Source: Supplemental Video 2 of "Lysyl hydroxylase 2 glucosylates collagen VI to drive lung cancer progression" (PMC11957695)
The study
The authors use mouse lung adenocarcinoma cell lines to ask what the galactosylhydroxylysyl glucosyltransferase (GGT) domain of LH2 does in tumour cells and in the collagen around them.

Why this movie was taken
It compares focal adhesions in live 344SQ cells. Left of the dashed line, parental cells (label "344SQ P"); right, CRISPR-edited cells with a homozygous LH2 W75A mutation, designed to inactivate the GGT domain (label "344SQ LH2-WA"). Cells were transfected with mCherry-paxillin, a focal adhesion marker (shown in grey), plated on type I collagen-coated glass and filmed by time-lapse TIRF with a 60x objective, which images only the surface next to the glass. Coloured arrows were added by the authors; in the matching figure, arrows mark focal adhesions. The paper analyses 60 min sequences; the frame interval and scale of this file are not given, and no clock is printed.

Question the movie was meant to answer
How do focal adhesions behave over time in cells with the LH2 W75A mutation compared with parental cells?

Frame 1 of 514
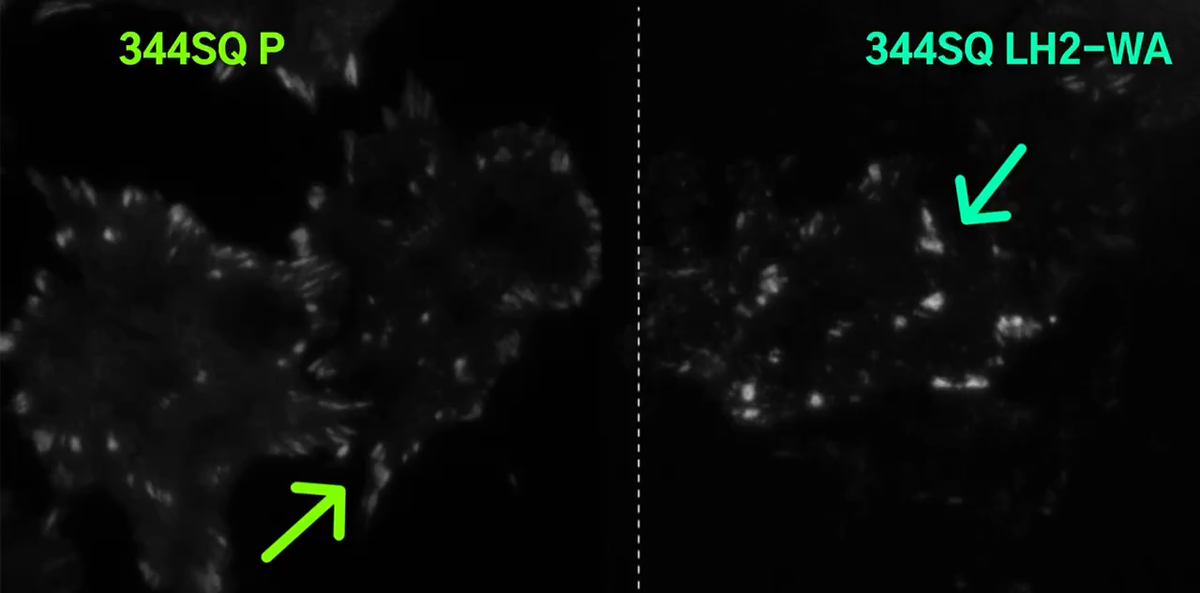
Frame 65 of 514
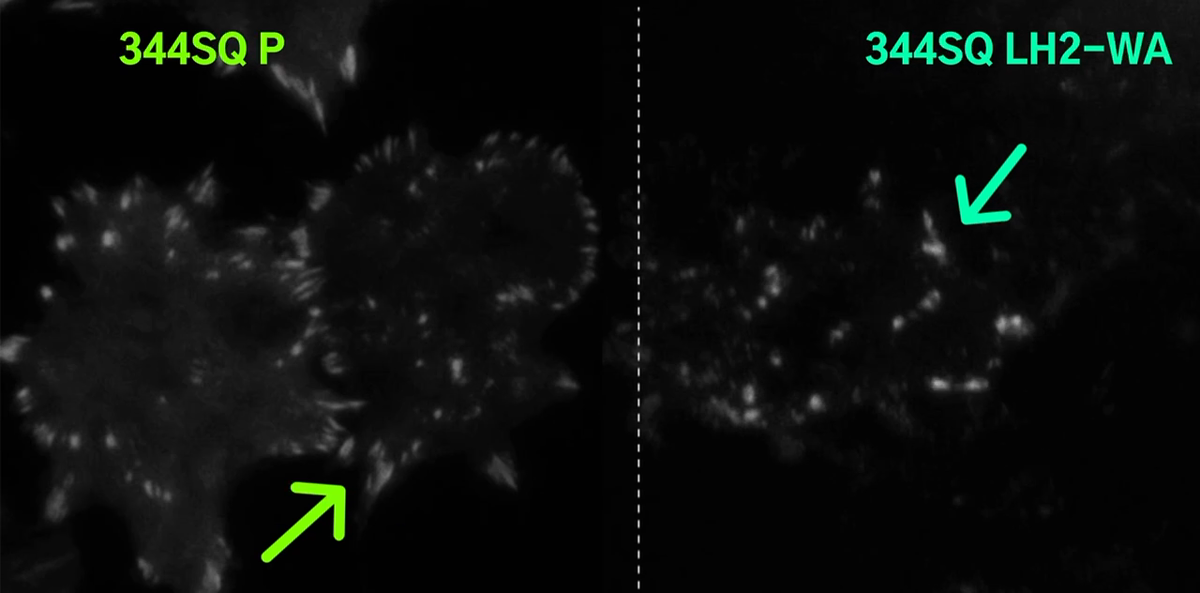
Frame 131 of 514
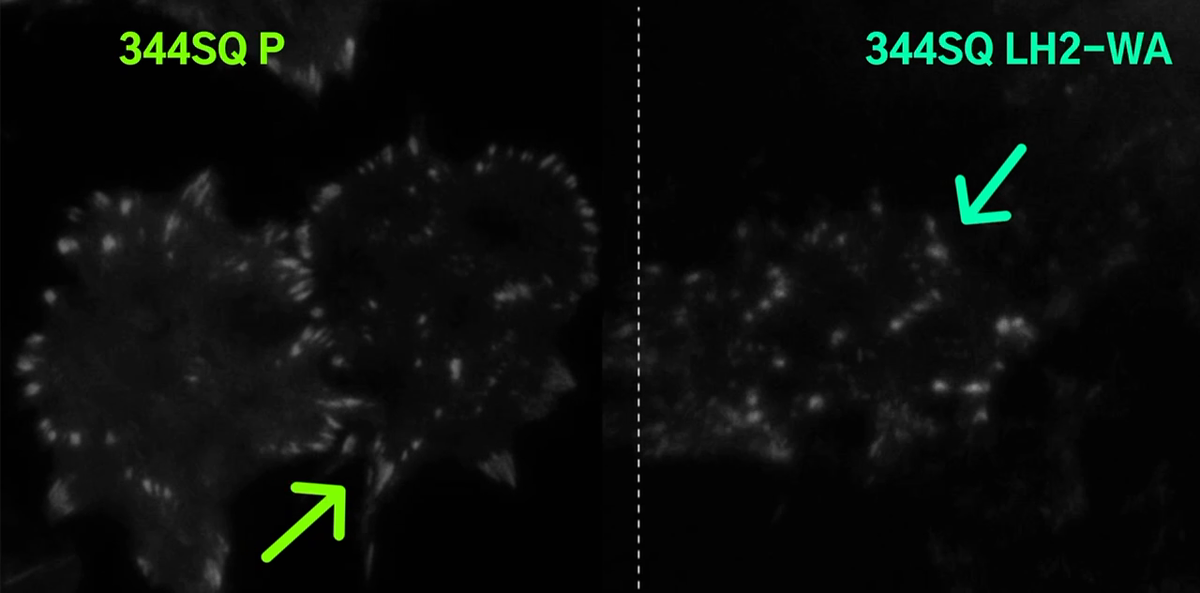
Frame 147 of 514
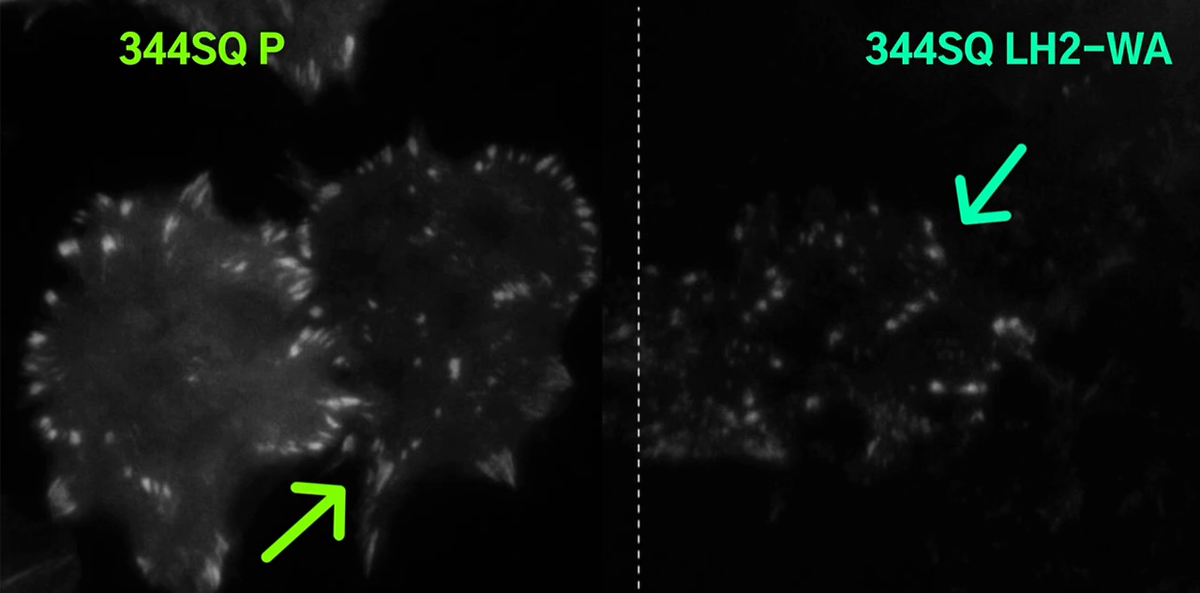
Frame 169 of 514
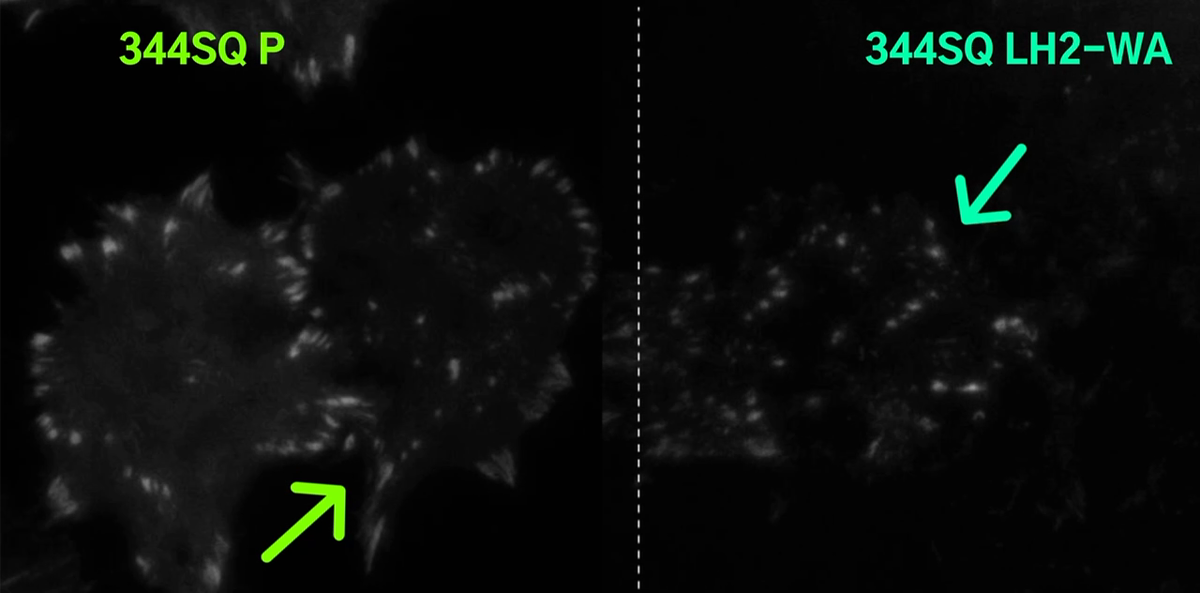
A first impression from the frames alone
The mutant cell keeps a fixed set of large adhesions while small ones turn over around them. Seen: the paired and central sites and the compact arrowed spot stay at nearly the same places to the end, while fine spots at the upper edge, lower edge and right flank appear and vanish. Most early parental marginal adhesions are released, slide or are replaced as their edges move. My earlier tracking followed about 22-32% of starting mutant adhesions to the end against 4-7% of parental ones, with similar median lifetimes over all spots. Inference: the mutation may mainly block disassembly of a mature subclass and leave turnover of nascent adhesions intact. A simple global slowdown would not predict this. Sliding parental adhesions are easier to lose in tracking, and there is one main mutant cell.

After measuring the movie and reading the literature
Mutant's bright adhesions stay put but mostly fade
In the one filmed mutant cell many of the brightest adhesions stay in place for the whole movie while small ones come and go, but most of them fade, and whether large adhesions are specially protected depends on how their loss is defined.

Limits first. There is one main LH2-WA cell and one LH2-WA movie. Many cells, rescue and FRAP cannot be run here, so whether the mutation causes anything below is untested.

What is seen. The film contains 120 distinct images. The lower pair, central pair and compact arrowed spot can be followed throughout. Of the brightest quarter at the first image, 15/18 mutant and 17/31 parental adhesions are still detected 60 images later. Fine spots turn over at the parental rate. Planted spots show that static adhesions are rarely lost or falsely continued; sliding ones were not calibrated. The first reader's contrast is real in this pair of fields.

What it is not. The set is not unchanged. Of 12 bright mutant tracks lasting at least 100 images, 8 end below half their starting amplitude; 4 keep 0.63-0.89. Clusters dim and split. Parental cells hold the same kind of site: 5 long bright tracks, 2 undimmed, 1 at 0.68 and 2 below half.

Is it selective? By plain detection, yes: bright-spot ratio 2.85, weak 1.04, interaction 2.72 [1.45-5.67]. As loss is defined by falling to a fraction of starting brightness, the interaction shrinks: 1.90 at 0.3, 1.50 at 0.4, 1.25 [0.67-2.32] at 0.5. Amplitude matching gives 1.64 [0.84-3.19] by detection and 0.92 at half-brightness. Against my reading, cohorts starting at images 20-50 retain it by detection (2.95 [1.46-7.56]) and at the 0.3 cut (2.27 [1.16-5.12]), and edge position does not explain it. The sites therefore stay visible longer, but a slower fall to half is not shown.

Other movie. One Col6-KR cell shows longer persistence in weak spots too (49/258 v 13/267 observations) with no 60-image interaction (1.04), although at 30 images it leans to bright spots (1.79 [0.94-3.18]).

Source and literature. The paper reports slower disassembly in GGT-inactive cells, and Figure 6E shows the slow tail. Supplemental Figure 12 contains fixed-cell areas and blots only. Long-lived mature central adhesions are known for other perturbations, and selection bias towards visible adhesions is a documented hazard.

Verdict. Observation partly confirmed: persistent positions yes, unchanged adhesions no. A selective block of mature-adhesion disassembly is not supported, and not excluded. What remains beyond the paper is an unsettled size split in one cell. Low interest.

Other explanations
1. Selective block of mature-adhesion disassembly, nascent turnover intact (about 15%). For: detection interaction, also for later starts and at the 0.3 cut; 4 of 12 bright mutant tracks keep 0.63-0.89 of their amplitude. Against: 8 of 12 fall below half; parental cells also hold 5 such tracks, 2 of them undimmed; no significant interaction at 0.4-0.6 cuts or with amplitude matching; no 60-image interaction in Col6-KR (1.04-1.05).

2. Uniform slowdown of all adhesions (about 10% for this LH2-WA cell). For: Col6-KR weak spots last longer, 49/258 v 13/267 observations. Against: weak LH2-WA spots show no slowing (0.85-1.08 by rank). At 30 images by detection Col6-KR itself leans towards bright spots, interaction 1.79 [0.94-3.18].

3. Parental sliding lost by the tracker (contributor of unknown size). For: parental adhesions move faster and image correlation falls sooner. Against: static planted spots are recovered in both panels. Not calibrated for moving spots.

4. Bleaching or focus change dims the mutant (possible contributor). Against a simple global loss: cell background 7-11 throughout, flat panel mean, new spots appear, 71 to 131 detections. Not excluded for bright structures; panel scaling is unknown.

5. Drift, debris, repeated frames. Panel shifts are a few px; repeats were removed; sites split, creep and dim.

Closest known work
Nearest: PMC11957695 (source, opened). Same movie; slower adhesion disassembly in LH2-WA with a long tail in 6E. Left as new: only the size split, which is criterion-dependent here.

PMC6435757 (opened by keyword). RhoG silencing raises paxillin-adhesion lifetime from 15 to 38 min with more mature central adhesions and unchanged disassembly rate. Same: long-lived mature central adhesions after a perturbation. Differs: gene, cells, larger adhesions.

PMC3136503 (opened by keyword). Paxillin TIRF tracking; stationary phase between assembly and disassembly; warns of bias from choosing large visible adhesions. Differs: fibroblasts, no collagen enzyme.

PMC8055892 (opened by keyword). Earlier LH2 glucosyltransferase paper; no adhesion-dynamics passage returned.

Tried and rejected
Raw frames as time points: rejected, 120 are distinct. Disappearance as the only survival measure: replaced by a range of relative cuts. My earlier statement that the effect comes from the opening bright cohort: withdrawn, later starts keep it. My earlier contrast of undimmed parental with fading mutant sites: narrowed, 2 of 5 parental tracks also fall below half. Edge distance as the whole explanation: rejected. Chance re-linking and loss of static spots: rejected. Whole-panel drift: rejected. Bootstrap was by track, not cell, so it cannot speak for the genotype.

